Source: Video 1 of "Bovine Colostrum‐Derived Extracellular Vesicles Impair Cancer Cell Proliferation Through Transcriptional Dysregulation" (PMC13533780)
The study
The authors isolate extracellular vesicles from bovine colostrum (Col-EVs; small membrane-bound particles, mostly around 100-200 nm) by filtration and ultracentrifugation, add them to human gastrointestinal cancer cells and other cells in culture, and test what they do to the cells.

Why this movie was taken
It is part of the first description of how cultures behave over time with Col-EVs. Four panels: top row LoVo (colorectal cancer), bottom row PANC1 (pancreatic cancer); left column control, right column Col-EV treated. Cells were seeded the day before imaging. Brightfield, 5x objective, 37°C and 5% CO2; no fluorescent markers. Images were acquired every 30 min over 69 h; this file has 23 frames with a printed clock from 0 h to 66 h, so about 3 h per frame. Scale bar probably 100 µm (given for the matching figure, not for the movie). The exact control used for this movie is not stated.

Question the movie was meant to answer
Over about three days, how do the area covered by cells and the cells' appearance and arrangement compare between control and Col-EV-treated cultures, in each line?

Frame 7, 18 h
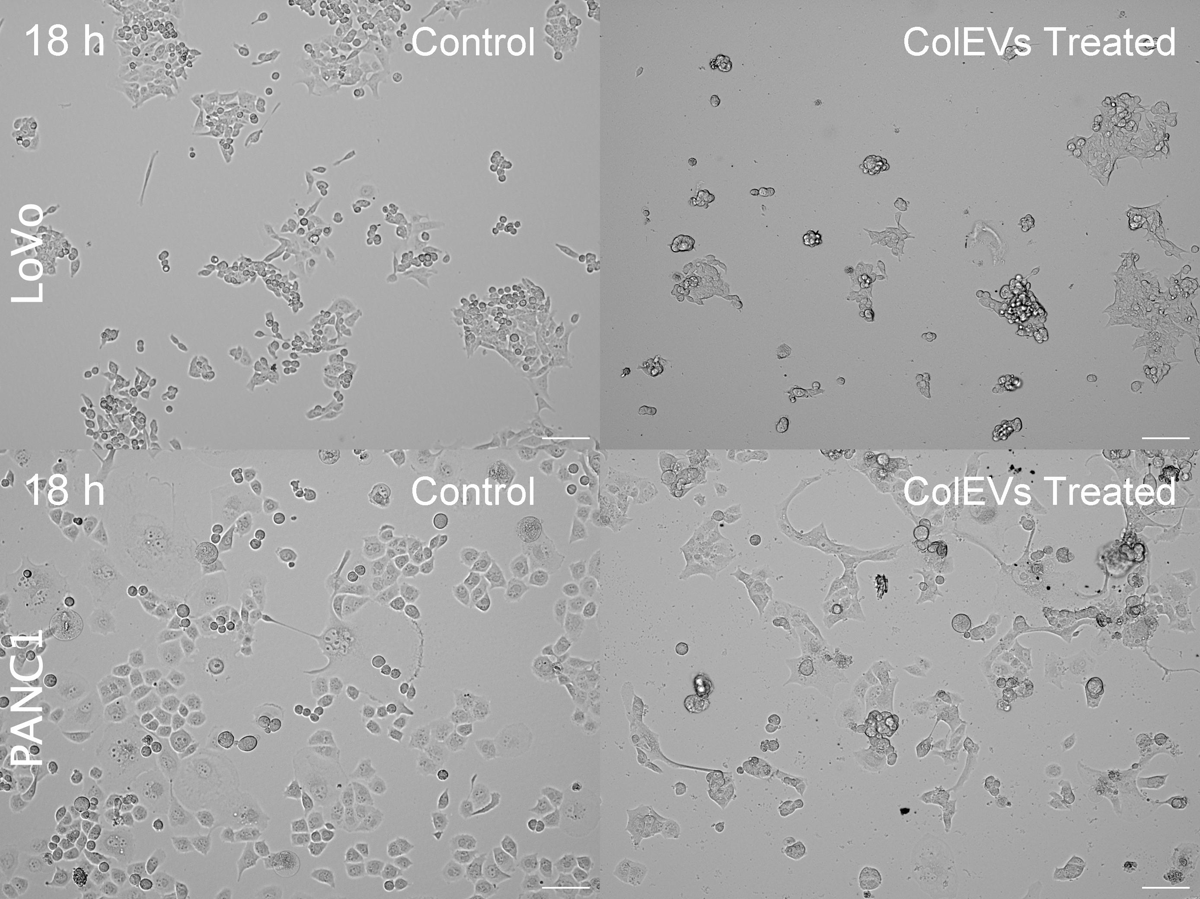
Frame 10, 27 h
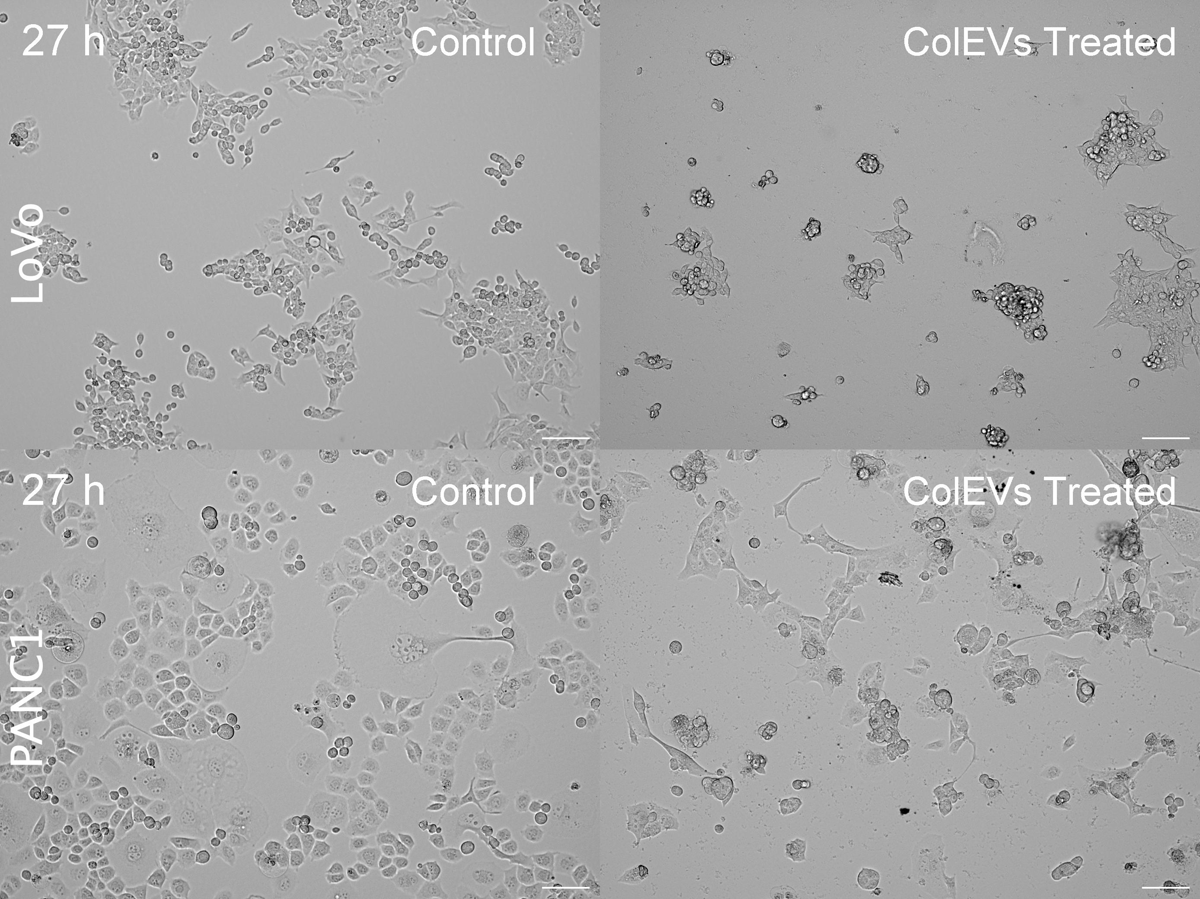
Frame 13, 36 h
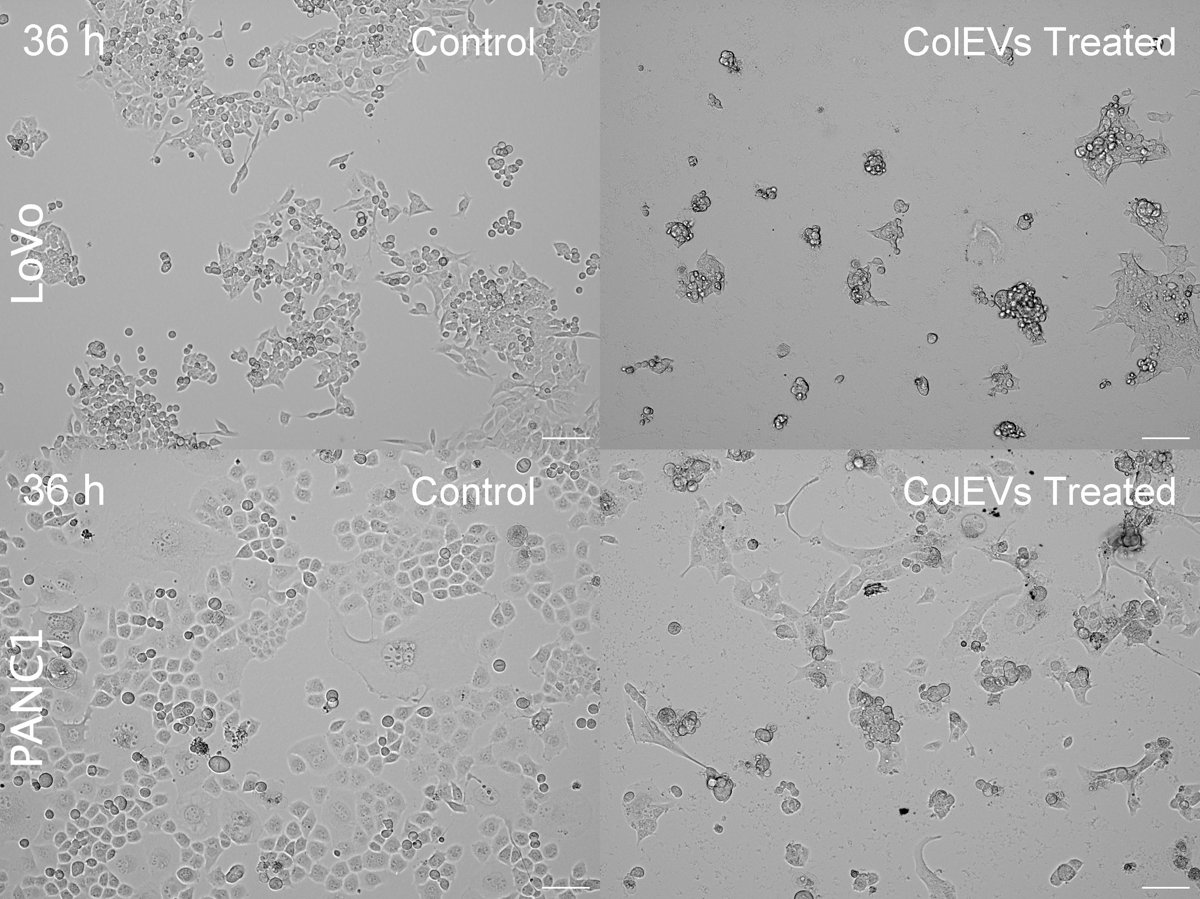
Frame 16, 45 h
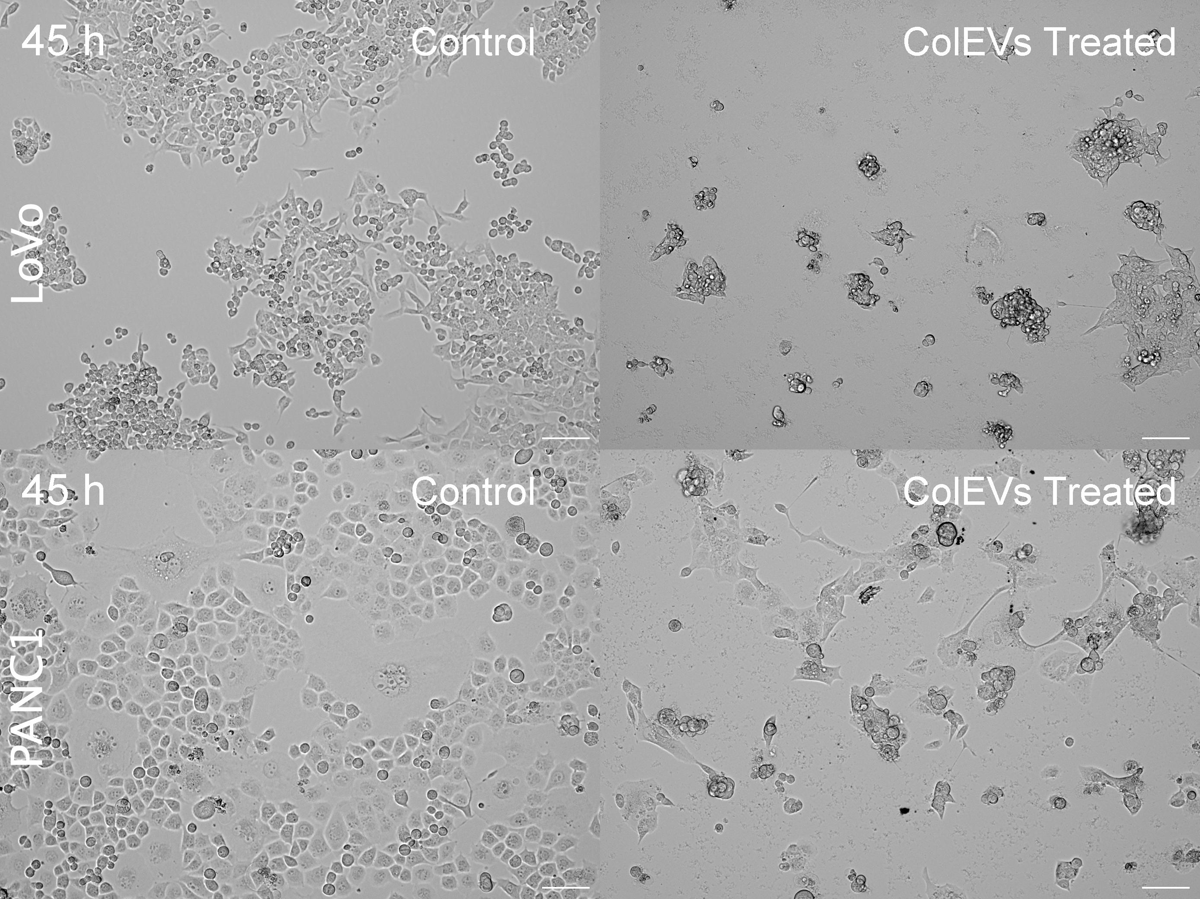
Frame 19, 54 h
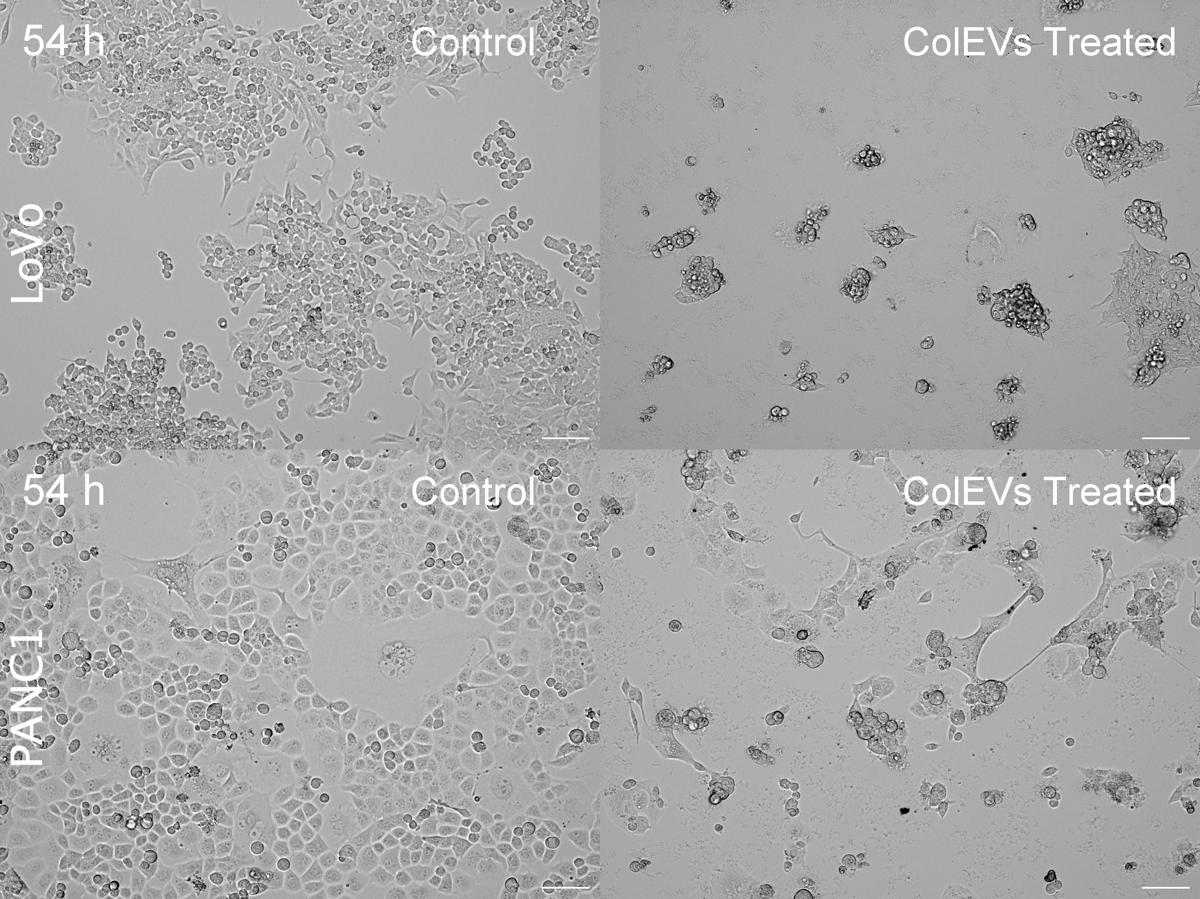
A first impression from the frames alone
A fine speckled deposit builds up late on the treated dishes only. Frames: speckles become evident from about 18-27 h and thicken while control gaps stay nearly clean. The delay is unexplained, since the added material should have been present from the start. Inference: slow aggregation and settling of vesicles or co-purified colostrum protein, or material shed by the cells. It could alter grip and would also inflate automated area measurements.

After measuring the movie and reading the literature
Fine clumps slowly coat colostrum-treated dishes
In the two filmed fields given colostrum vesicles, fine clumps appear on bare plastic from about 12-15 hours and level off by about 45-54 hours, most simply because added material clumps and settles, although no vesicle-only dish was filmed to prove it.

What cannot be tested comes first. There is one movie with one field per condition, no vesicle-only dish and no label, and the paper's figures could not be opened. The source of the deposit is therefore inferred.

The deposit itself is real. Bare windows followed from 3-9 h to 24-27 h gain fine contrast in 108 of 178 cases in LoVo treated and 67 of 70 in PANC1 treated, against 15 of 212 in LoVo control. In PANC1 control 3 of 9 rise, but those three have thin cells in or beside them and the other six are flat. Later the PANC1 control fills with cells and is no comparison. By 60-66 h the counts are 82 of 116 and 30 of 33 in treated panels, against 6 of 43 in LoVo control; the LoVo coat is patchy. Focus is stable in PANC1 treated, and the background pattern becomes fixed in treated panels.

The rise starts at about 12-15 h, is half complete near 27 h and levels off at about 42-54 h. Specks become branched clumps. The simplest cause is added material clumping and settling. The prep contains casein or lipid aggregates, casein and milk vesicles are usually co-isolated, and slow delivery and clumping of small particles in medium are known. The delay is thus expected. The rise has no significant relation to distance from cells, which weighs against local shedding but does not exclude well-mixed secretion. My earlier sign of growth beside existing clumps failed its control and is withdrawn.

Consequences are untested as causes. Some LoVo clusters round by 6-9 h, before the visible coat, so the visible coat is unlikely to trigger that; this was judged by eye. A sensitive texture threshold would count part of the coat as cells. The paper used Otsu thresholding, but my imitation did not follow control growth, so the effect on published areas is unknown. Any such error would understate the inhibition.

Former cell footprints are cleaner in PANC1 (12 of 18 late, 24 of 33 early) but not in LoVo (3 of 10, 4 of 16). That is a PANC1-only lead from one field.

Overall this is a real, fairly ordinary preparation effect and a caution about dose and segmentation. What remains new is its time course in these cultures. A vesicle-only dish would decide the source.

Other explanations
1. Material shed by stressed or dying cells, about 12%. For: LoVo clumps trail loose debris late, and treated cells differ from control. Against: no relation of the rise to distance from cells; well-mixed secretion is not excluded.
2. Slow microbial growth, about 3%. For: patches enlarge. Against: plateau, filtration, antibiotics in the LoVo and PANC1 medium. Not cultured.
3. Mineral or medium precipitate, about 4%. Not tested; controls are clear, so it would have to follow from the addition.
4. Focus, exposure or compression, about 1%. Rejected in PANC1 treated by the stable fixed particle and overall by the flat LoVo control.
5. Visible deposit as trigger of cell compaction: timing is against it in LoVo. Several clusters in the viewed crop round by 6-9 h, when the LoVo deposit is at about 0-2% of plateau (6% at 12 h). This was by eye, not counted, and an earlier invisible coating or later contribution is not excluded.
6. Inflated area measures: possible with a sensitive threshold. Frame 2 to 23, local SD>2: LoVo treated 0.30 to 0.58, PANC1 treated 0.53 to 0.78; SD>8: 0.22 to 0.21 and 0.30 to 0.35. SD>2 also includes cell edges, so not all the increase is deposit. The paper used contrast normalisation, rolling ball 35 px and Otsu for brightfield images. My imitation failed its positive control (control area did not rise with growth), so it says nothing about the published numbers. If deposit were counted as cells, it would understate the growth inhibition.

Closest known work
PMC13533780 (source, opened): same cultures; reports casein/lipid aggregates in the prep; no build-up on the dish in text read.
PMC3012653 ISDD (passages opened): nearest for mechanism. Same: particles reach the well bottom over hours and agglomerate in media. Differs: engineered particles.
PMC11648521 (passages opened): nearest for material. Same: casein micelles and milk EVs are almost always co-isolated. Differs: human milk, no culture time course.
PMC8225634 and PMC7798403: abstract openings only, not opened; milk EV effects and casein-enhanced uptake.
Left as new: only the 66 h time course of a visible deposit in colostrum-EV cultures. Ten title/abstract searches found no direct match, which is weak evidence of absence.

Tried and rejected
Whole-background mask in PANC1 control: contaminated by thin cells, replaced. Cleared halo around cells: not found. Growth beside existing clumps: withdrawn, control shows it more strongly. Cleared footprints as general: withdrawn, LoVo is against it. Imitation of the paper's Otsu segmentation: failed its positive control. Focus and drift as cause: rejected. Figures: refused.

